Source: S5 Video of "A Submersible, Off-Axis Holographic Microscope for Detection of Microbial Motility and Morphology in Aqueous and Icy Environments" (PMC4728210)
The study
The authors built a portable digital holographic microscope, took it to sea ice near Nuuk, Greenland, and imaged the natural, unlabelled microbes (prokaryotes and eukaryotes) in brine drained from the ice, with or without added nutrients or warming.

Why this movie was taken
It is one of the recordings of brine given the amino acid serine. It appears to match a figure panel of Malene Bay brine measured in the field (brine about -4°C) with serine added to the sample chamber; the caption itself does not name the site. Single greyscale panel, reconstructed from 405 nm holograms with no dye or stain. Whether it shows amplitude or phase is not stated. Reconstruction was generally at one z plane, so out-of-focus objects can show diffraction rings; laser speckle gives background texture. Passive sample drift and Brownian motion can occur. The camera records up to 15 frames per second; this movie's frame interval and scale are not stated, and no clock or scale bar is visible in the frames supplied.

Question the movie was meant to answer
What objects are present in serine-supplemented brine, and how does each of them move, if at all, relative to the others and to the background?

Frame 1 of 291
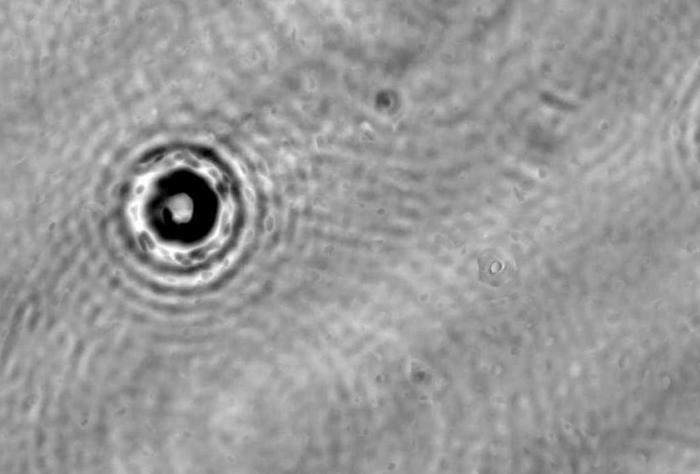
Brine in sea-ice channels is home to a mixed community of bacteria, archaea and larger eukaryotes such as diatoms and flagellates, living in cold, salty, viscous water. In other sea-ice and seawater samples, small microbes ran and reversed as if driven by single polar flagella (PMC11902266); eukaryotic flagellates beat theirs with dynein, and pennate diatoms glide only against a surface. Here the brine has received serine, which many bacteria can use as food and some detect through chemoreceptors (as in Vibrio cholerae, PMC4754685); the test is whether any unlabelled cell now swims independently of Brownian jitter and shared drift.

The community is so far a sparse mix of sizes. One large, strongly scattering body dominates, with a dark rim around a paler centre and wide diffraction rings; it could be a eukaryotic cell, but a bubble or mineral grain is equally possible, and the rings exaggerate its size. Well away from it lie a compact dark particle, a small oval body inside a faint halo, and a short rod-like streak. The streak might be an elongated cell or chain, or just one edge of a bigger out-of-focus body, since a diffuse dark patch and a fainter parallel streak lie between it and the oval. Many finer specks could be prokaryotes, though speckle looks similar. A single frame cannot show which are alive or motile, nor any response to serine.

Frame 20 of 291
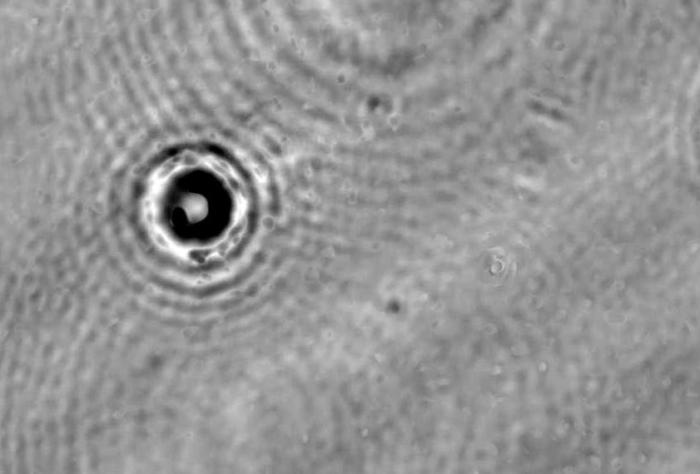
At least one small organism is probably swimming. A compact dark body, starting below and left of the haloed oval, travels about one width of the large body's dark core, first up and left and then almost straight up before leaning left again. Its pace is uneven: brisk, slower, then fastest in the second half. The oval barely moves, and the compact particle and the rod-like streak shift only a little, down and left, so neither shared drift nor Brownian jitter explains this path easily. Flagellar propulsion would, although local flow or a density difference remains possible, and the flagella are not resolved.

The large body creeps the other way, to the right, by about a fifth of its core width, while its inner dark inclusion grows clearer. That could be slow rolling or a change of depth, so it is not evidence of life. The oval may be stuck to the chamber wall or simply non-motile. Strengthening broad rings suggest another large object is entering out of focus. Without a comparison before serine was added, none of this motion can be called a response to it.

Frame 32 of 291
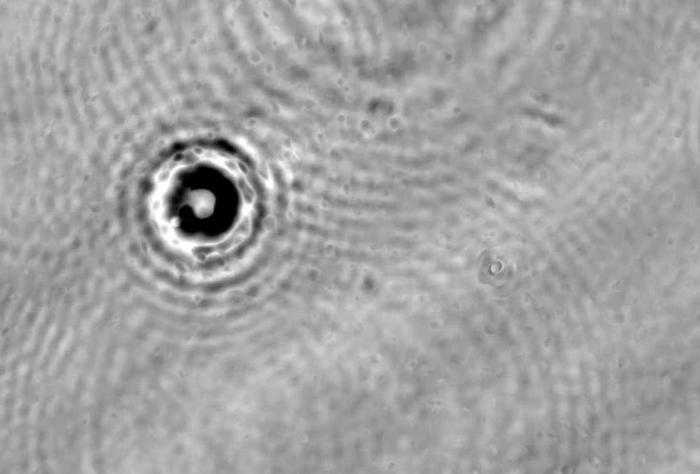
The small dark organism is still travelling, up and leftward along a nearly straight course, by just under half the large body's core width. In viscous brine a microbe this small stops almost at once when its thrust stops, so sustained travel needs continuous force: probably beating or rotating flagella, although sinking or a local current remains possible. It shows no clear turn or reversal, and its fading contrast suggests that it is also leaving the reconstructed depth, so its true path may be longer than the projected one. Its course narrows the gap to the large body, but one path is no evidence of attraction.

The oval again holds its place and the rod slips only slightly the opposite way to the large body's continuing slow creep, so a single uniform drift does not carry everything. Within the large body, the dark inclusion now opens toward the rim beside a bright spot. Slow rotation or a change in depth could produce this; neither requires a living cell.

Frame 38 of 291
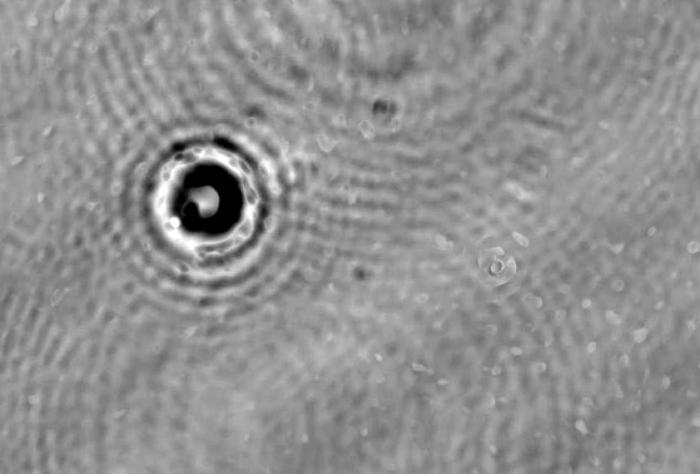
The small dark organism keeps travelling up and leftward, covering about a fifth of the large body's core width at roughly its earlier pace, with no reversal. Steady progress still fits continuous flagellar thrust, though a local current is not excluded. Its contrast sharpens again, so the fading I took as departure from the reconstructed depth has not continued; it may be weaving slightly in depth.

Many small pale bodies become visible, first around and below the oval and then across much of the field. This is too widespread and abrupt to be growth, and no individual tracks show cells swimming in. They could be prokaryotes carried into focus, but deposits on the chamber or optics exposed by a slight shift or a change in the reconstructed background are more likely; a swarming response to serine is not supported.

The oval stays put, and the large body creeps slightly up and right, still consistent with passive movement.

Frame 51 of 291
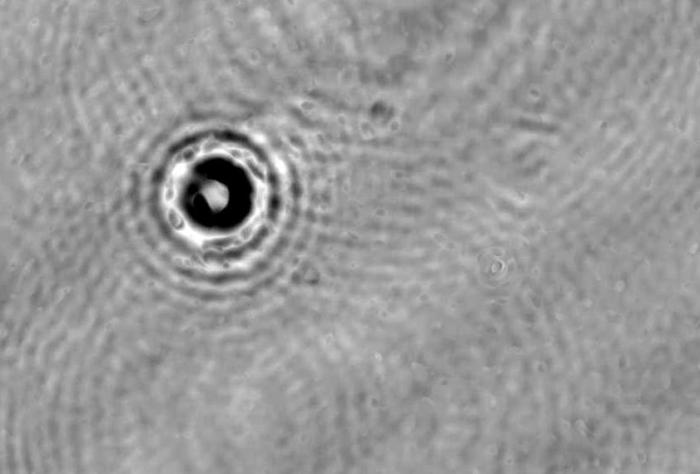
The small dark organism changes course for the first time. It moves little at first, then advances in uneven spurts, covering about two-thirds of the large body's core width, mainly leftward and slightly down instead of up and left. Constant sinking would not readily produce such a turn and changing speed, so swimming gains support, though unsteady local flow remains possible. Its contrast fades, sharpens and fades again, so it is probably weaving through depth, perhaps on a helical path driven by flagella that are not resolved. It passes nearer the large body, but nothing shows that it is steering toward it.

The numerous pale bodies fade largely in place, without swimming away. This strengthens the view that they were fixed deposits or background reconstruction, not a population responding to serine. The oval also fades without moving, so it may be attached to the chamber wall, or not a cell at all. The large body continues its slow creep up and right, and its rim spot loses brightness, which passive rolling or a depth change could explain.

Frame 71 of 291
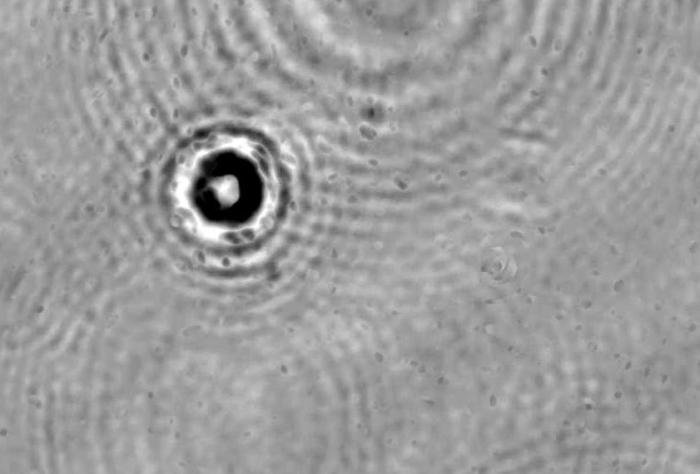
The small dark organism pauses and then resumes travelling, so its motion is intermittent. It first edges left and slightly up by about a fifth of the large body's core width, comes almost to a stop while compact and dark, then moves left and slightly down by about four-tenths of the core width, fading again. A change in flagellar thrust or swimming into or out of the imaged depth could produce this. The rod-like streak and compact particle also slip, but down and left, by only about a quarter of its displacement, so shared drift may add a little to its path without explaining the stop and restart.

The numerous small bodies reappear as dark spots, many at the positions they held when pale. This reversal fits a change in depth or reconstruction of fixed objects, either attached cells or deposits, rather than motility or growth. Some beside the large body stay put as it continues creeping up and right, so they are probably not parts of it. The oval remains fixed as well.

Broad rings above the large body strengthen, probably from another large, out-of-focus object. None of this identifies a serine response.

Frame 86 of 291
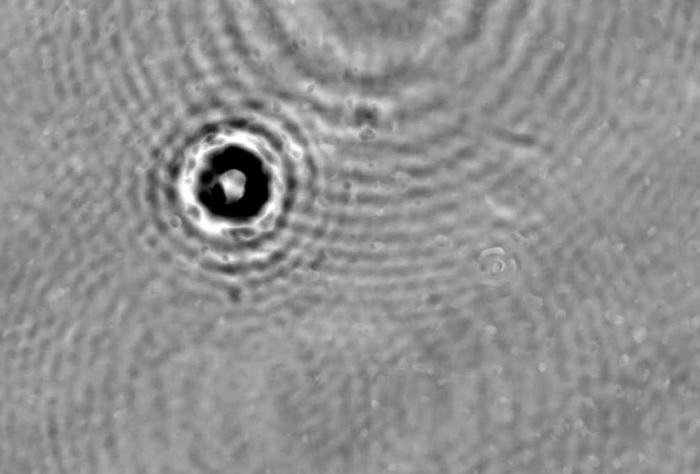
The small dark organism skirts the lower side of the large body, advancing left and down by about six-tenths of that body's core width. It hesitates at first, makes a quick spurt, then continues more slowly and unevenly. The compact particle slips left by only about a fifth of that distance and the oval holds still, so shared drift explains little of the path; pulsed or variable flagellar thrust fits better, though local flow around the large body could also bend the track. It passes without stopping, giving no sign of attachment or attraction.

A second dark body becomes visible against the large body's opposite flank, then keeps pace with its slow creep and fades. It may be a cell or particle carried along, or part of a rolling body; no approach by swimming is seen.

The scattered small bodies turn pale again, on the oval's side first. Not all match the earlier dark positions, so fixed objects at more than one depth may be involved; none shows a swimming track.

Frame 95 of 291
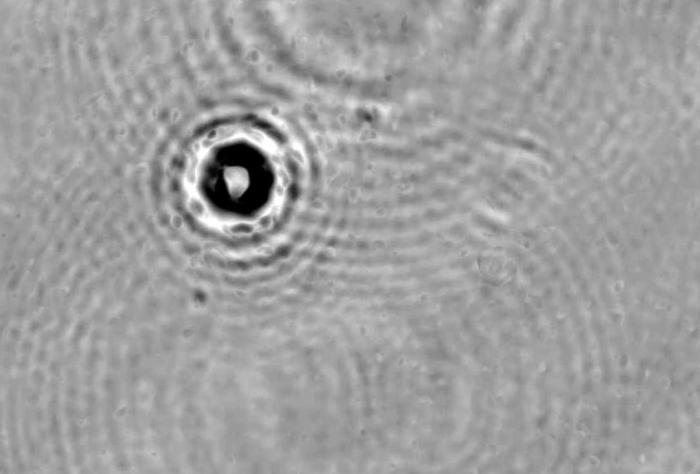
The small dark organism leaves the underside of the large body behind, travelling almost straight left by nearly half that body's core width. Its earlier downward course has levelled off, and it advances in every part of the interval with no clear pause or reversal. Meanwhile the compact particle, rod and oval scarcely move, and the large body creeps slightly the opposite way, so shared drift explains this path even less well than before. Sustained flagellar thrust remains the most likely cause, although local flow cannot be ruled out. The organism also becomes more compact and dark, probably because it swims back toward the imaged depth. Its passage and departure give no evidence that it was feeding on or attracted to the large body.

The oval and the scattered pale bodies fade in place, again suggesting fixed objects seen at a changing depth. The large body's pale centre broadens as its neighbouring inclusion grows less distinct, which slow passive rolling or a focus change could explain.

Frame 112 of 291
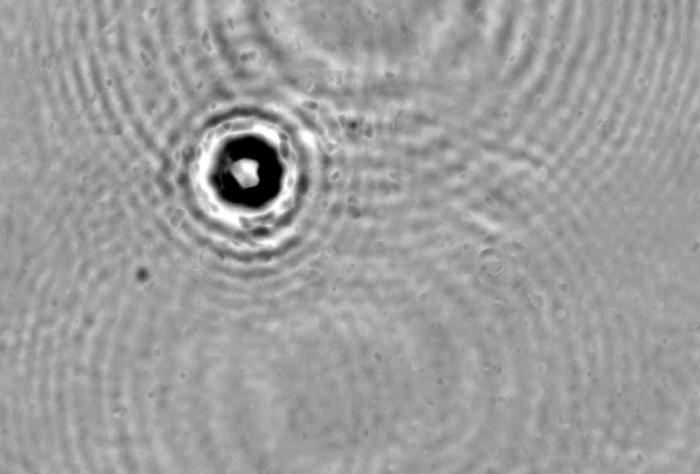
The small dark organism keeps swimming and bends its course. It first runs almost straight left, then turns upward and slows, covering almost nine-tenths of the large body's core width overall. The compact particle meanwhile slips left and down by about a fifth of the core width, and the oval barely moves. Shared current could therefore add a little to the leftward run but not the upward bend. A gradual turn fits changing flagellar thrust or steering near a surface better than a sharp reversal, though local flow is still possible. The organism remains compact and dark at the end, so it is probably near the imaged depth, and nothing ties the turn to serine.

The large body creeps up and right on the same line as before, a little faster late in the interval; this line carries it past the oval rather than at it. Its pale centre changes from tapered to notched, probably through passive rolling, although a focus change could contribute. The scattered small bodies grow clearer largely in place and show no swimming tracks.

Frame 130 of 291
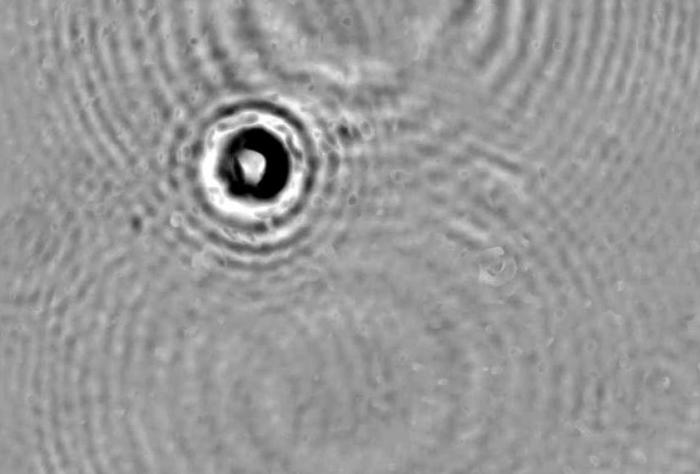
The small dark organism keeps swimming and swings smoothly from leftward through upward to slightly rightward, ending about seven-tenths of the large body's core width above its starting point. It quickens modestly over the interval, with no pause or sharp reversal, so the slowing I noted before was not the start of a stop. Together with the previous bend, this makes one long, same-handed curve, which probably reflects asymmetric flagellar thrust or circling near a surface; other microbes do both, but no flagella are resolved here. The arc slightly narrows its gap to the large body, which alone is no evidence of attraction.

The large body creeps up and right by only about a tenth of its core width, and a dark particle on its far side slips left and down, so no uniform current explains the arc, though local flow might contribute. The oval stays fixed as it and the scattered bodies near it turn paler, again suggesting a depth change. The large body's widening centre and reshaped left flank fit slow passive rolling.

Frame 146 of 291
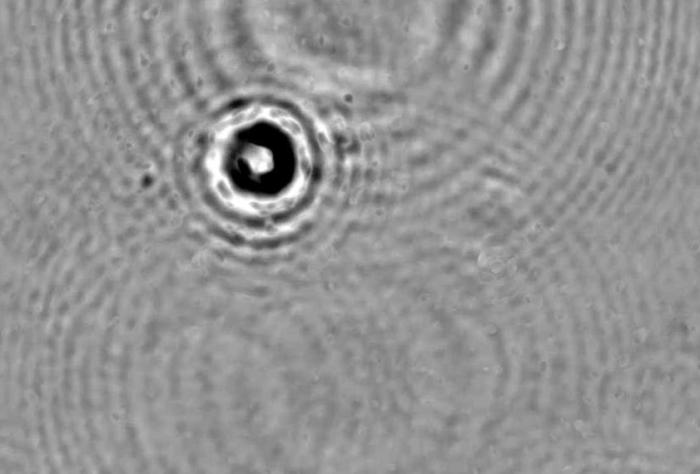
The small dark organism keeps swimming along the same arc, climbing past the large body's flank and bending further right. It covers about six-tenths of that body's core width without a stop or reversal, but slows by about a third in the second half as it turns more tightly. Either its thrust drops or part of its travel is now in depth, while a slight flagellar asymmetry, or a nearby surface, keeps turning it the same way; E. coli circles beside walls in this manner (PMC4438609). It fades briefly, then ends compact and dark, which fits a small excursion in depth. The curve suggests part of a loop or a helical path seen in projection, but no full circuit has been completed. The large body creeps up and right by little more than a tenth of its core width, so a shared current could supply only a small part of this motion.

The oval and nearby pale bodies brighten, then fade in place, while a compact dark spot emerges beyond the large body and stays put. This again fits fixed objects changing focus, not arriving swimmers. The large body's inclusion sharpens beside its pale centre, consistent with slow rolling or a focus change.

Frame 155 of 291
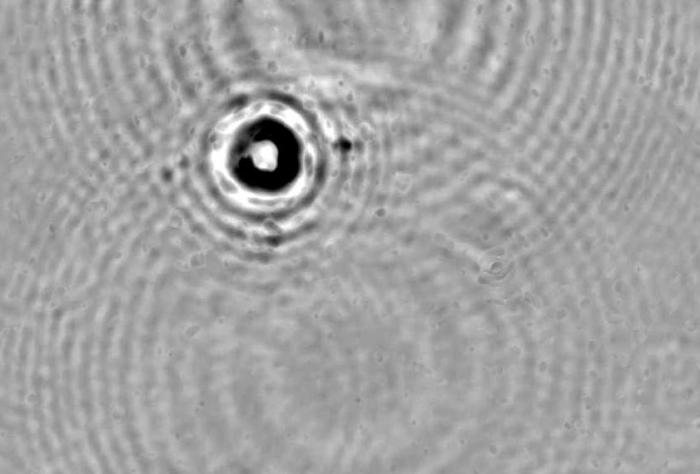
The small dark organism keeps following its same-handed curve and now heads right and only slightly up, so since its leftward run its heading has swung through almost half a turn. It blurs for a few frames into a dark crescent beside a pale ring, moving on meanwhile, and comes out compact and dark about three-tenths of the large body's core width from where it started. The brief contrast change fits a dip through the imaged depth, as on a helical or circling path. It is slower than on its leftward run, so thrust may be lower or more of its travel may be in depth; flagella are not resolved. A smaller spot appears close beside it at the end, too briefly to be called a second cell.

On the large body's other side the compact particle, which has been slipping slowly down and left, darkens as it nears the body's rings, while the fixed spot above it turns pale. Opposite changes in neighbours fit objects at different depths, not arriving swimmers. The oval also sharpens without moving. A pale streak now touches it: the rod-like streak's fainter partner, which has slid down and left with it at a constant spacing. The pair is therefore probably two edges or fringes of one drifting, out-of-focus body, not a beating flagellum.

The large body creeps less than a tenth of its core width up and right, and its pale centre changes shape, still consistent with passive rolling.

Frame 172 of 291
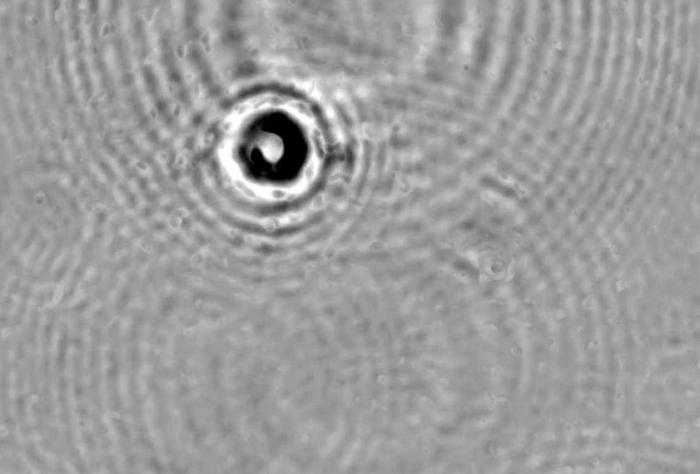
The small dark organism is probably still swimming, but more slowly. It moves right and slightly up by about a quarter of the large body's core width, nearly stops, then blurs among the large body's rings. A compact spot shows briefly just to the right and below where it stalled, which may be the same organism turning downward. A darker patch on the large body's near flank was there before the organism arrived and moves with the rings, so the organism is not shown to touch or join it. Passage at another depth remains as likely as contact.

The large body moves up and right by about a sixth of its core width, opposite to the usual drift and too slowly to have carried the organism there. Its inclusion curves into a hook, consistent with passive rolling. The compact particle on its far side slips slightly down and blurs, without clear swimming.

The oval stays fixed while the pale streak beside it slides on down and left and gains a dark flank. The parallel streak farther off is the rod-like one seen from the start; the two keep their spacing, with a diffuse dark patch between them. That favours edges or fringes of one passively drifting body, perhaps a flat-sided cell such as a diatom, over an active flagellum.

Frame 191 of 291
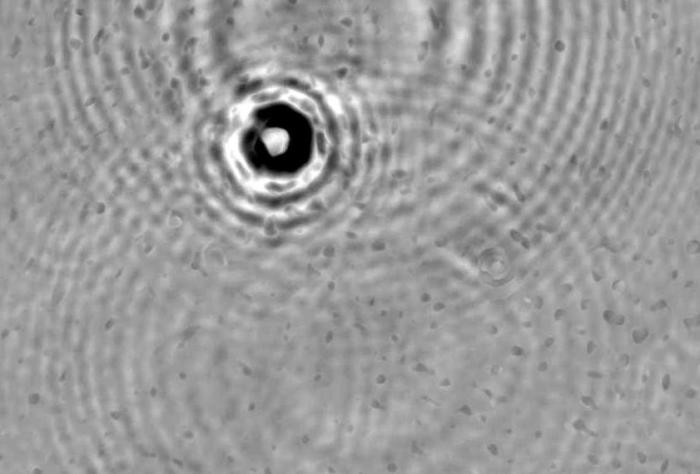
The small swimmer can no longer be followed with confidence. A compact dark spot just beyond where it stalled edges right and down for a few frames, which would continue its same-handed curve, but it sinks into the chequered diffraction rings and no moving body emerges. It may have swum out of the imaged depth, or may be hidden or attached there. The dark blur higher on the large body's near flank also fades, but it was not clearly the swimmer. A faint pale ring appears below the large body and stays put, so it is not evidence of the swimmer leaving.

The scattered small bodies darken across the field, many exactly where pale spots lay before. This repeated switch without displacement again favours fixed objects shifting through focus, such as wall-attached cells or deposits, over growth or a population stirred into swimming by serine. The oval stays fixed as its ring widens, and the streak beside it turns pale again as it drifts on without beating.

The large body creeps mainly upward by about a seventh of its core width. Its hooked inclusion thins as the pale centre becomes compact, probably through passive rolling or a depth change. On its far side the compact particle slides down by about a quarter of the core width as it fades, the opposite way, so the two are not carried by one uniform current.

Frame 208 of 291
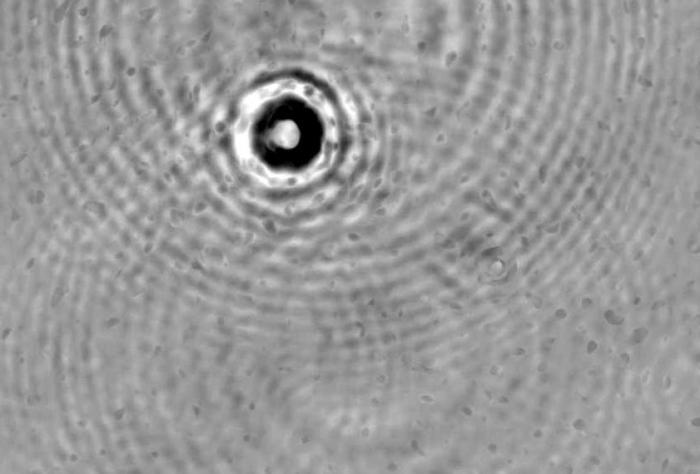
No swimming microbe can be identified now. The small swimmer lost beside the large body does not re-emerge, so departure in depth, concealment and attachment all remain possible. A compact dark body just below the large one keeps its place while the large body creeps right and slightly up by about a sixth of its core width. It is therefore neither carried along nor swimming, and is probably a deposit or wall-attached cell. Another dark spot becomes clear on the near flank and also stays put, so it is not evidence of the swimmer returning.

The large body's pale centre grows rounder and its hooked inclusion shrinks to a short trailing wedge, consistent with slow passive rolling or a depth change. The compact particle can no longer be separated from the rings on its far side.

The scattered small bodies fade largely in place, while the oval stays fixed. The streak beside it darkens along one flank and keeps sliding slowly down and left with its parallel partner, without beating, as a passive out-of-focus body would. Broad rings spread farther below the large body, probably as the out-of-focus object above it shifts in depth; they also mask faint cells, so the absence of visible swimmers does not show that serine left the community inactive.

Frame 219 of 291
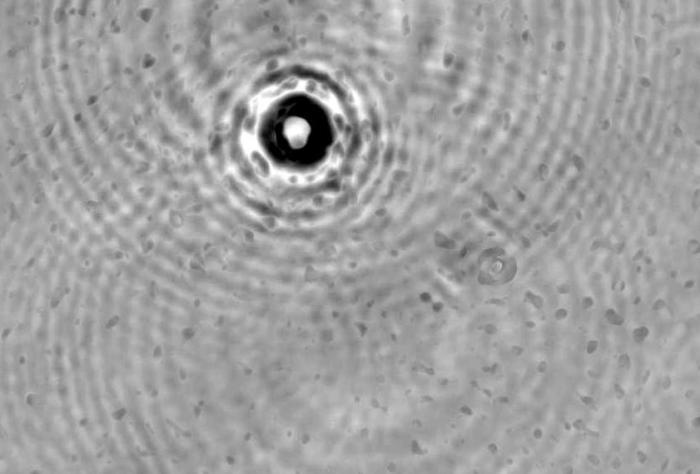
No microbe is seen swimming in this interval; the only displacements are slow and passive. The large body creeps right and very slightly up by about a ninth of its core width. An elongated oval object appears in the halo at its trailing flank and holds its position as the body moves away, so it is probably a fixed cell or deposit, not part of the body. A dark patch strengthens on the flank facing the oval, about where the compact particle's slow downward slide would have brought it, so it is more likely that particle than the lost swimmer.

The large body's trailing wedge disappears and its pale centre becomes compact and slightly angular, again fitting passive rolling or a depth change.

The scattered bodies darken again, many exactly where they were before, and a pair near the oval sharpens without moving. As the oval's ring also darkens, a shared change in focus is likelier than any serine response. The streak turns pale and now lies clear of the oval, below and to its left, because it and its parallel partner have kept drifting that way and slowly turning together.

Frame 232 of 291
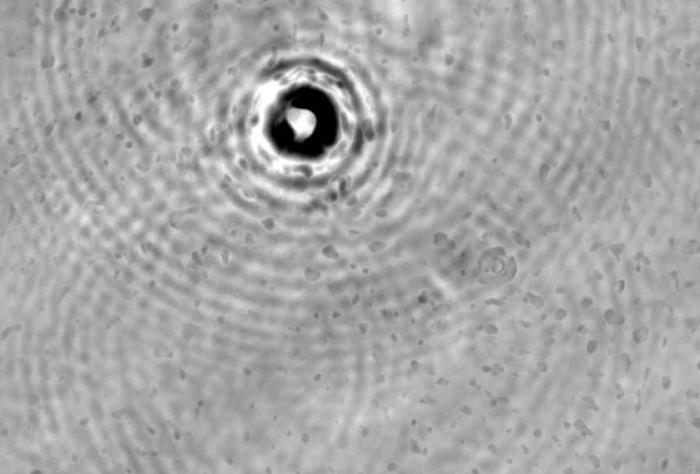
No swimmer reappears, and the scattered small bodies again behave as fixed objects. They fade almost completely across the field, then many return dark in the same places by the end. Cells could not plausibly swim off and return to the same spots together, so a shared shift in focus or reconstruction is the likely cause; attached cells and deposits remain indistinguishable. The oval's ring weakens and returns with them, while the pale streak, drifting away from it, persists without beating.

The large body creeps up and right by about a seventh of its core width. Its pale centre changes from compact to pointed, reaching toward the upper-left rim, which fits continued passive rolling or a depth change. The dark patch on the flank facing the oval resolves into two small spots: one stays put, while the other shifts down and left by about a seventh of the core width, in the direction the compact particle has drifted. It is therefore probably that particle, not the lost swimmer. A dark spot just beyond the leading flank holds still, and is therefore not being pushed or carried along. Nothing here points to a serine response.

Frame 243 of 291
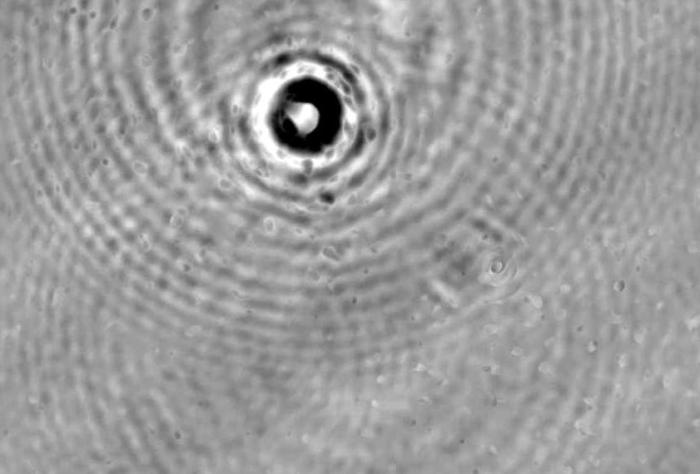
A small dark body comes into view again late in the interval. It appears two-thirds of the way through, as a blur below and right of the large body beside a fixed speck, and barely moves before fading somewhat. It could be a swimmer entering the imaged depth; it lies about two core widths from where the earlier one was lost, within reach at that organism's usual pace, but no path joins them.

Just below the large body, the lower of two neighbouring dark spots grows darker while the upper one fades. The surviving spot shifts left by only about a tenth of the large body's core width, which fits the compact particle's slow passive drift; the upper one is probably a fixed object leaving focus.

The large body creeps up and slightly right by about a tenth of its core width, and a small dark spot on its underside nearly keeps pace, so it may be carried along or belong to the body. The dark wedge beside the pale centre becomes distinct again, through slow rolling or a depth change.

The scattered bodies fade and many return pale in place, while the oval's outer ring weakens and its small inner ring sharpens. Cells swimming away would leave tracks, so a shared focus shift still explains this better than a response to serine.

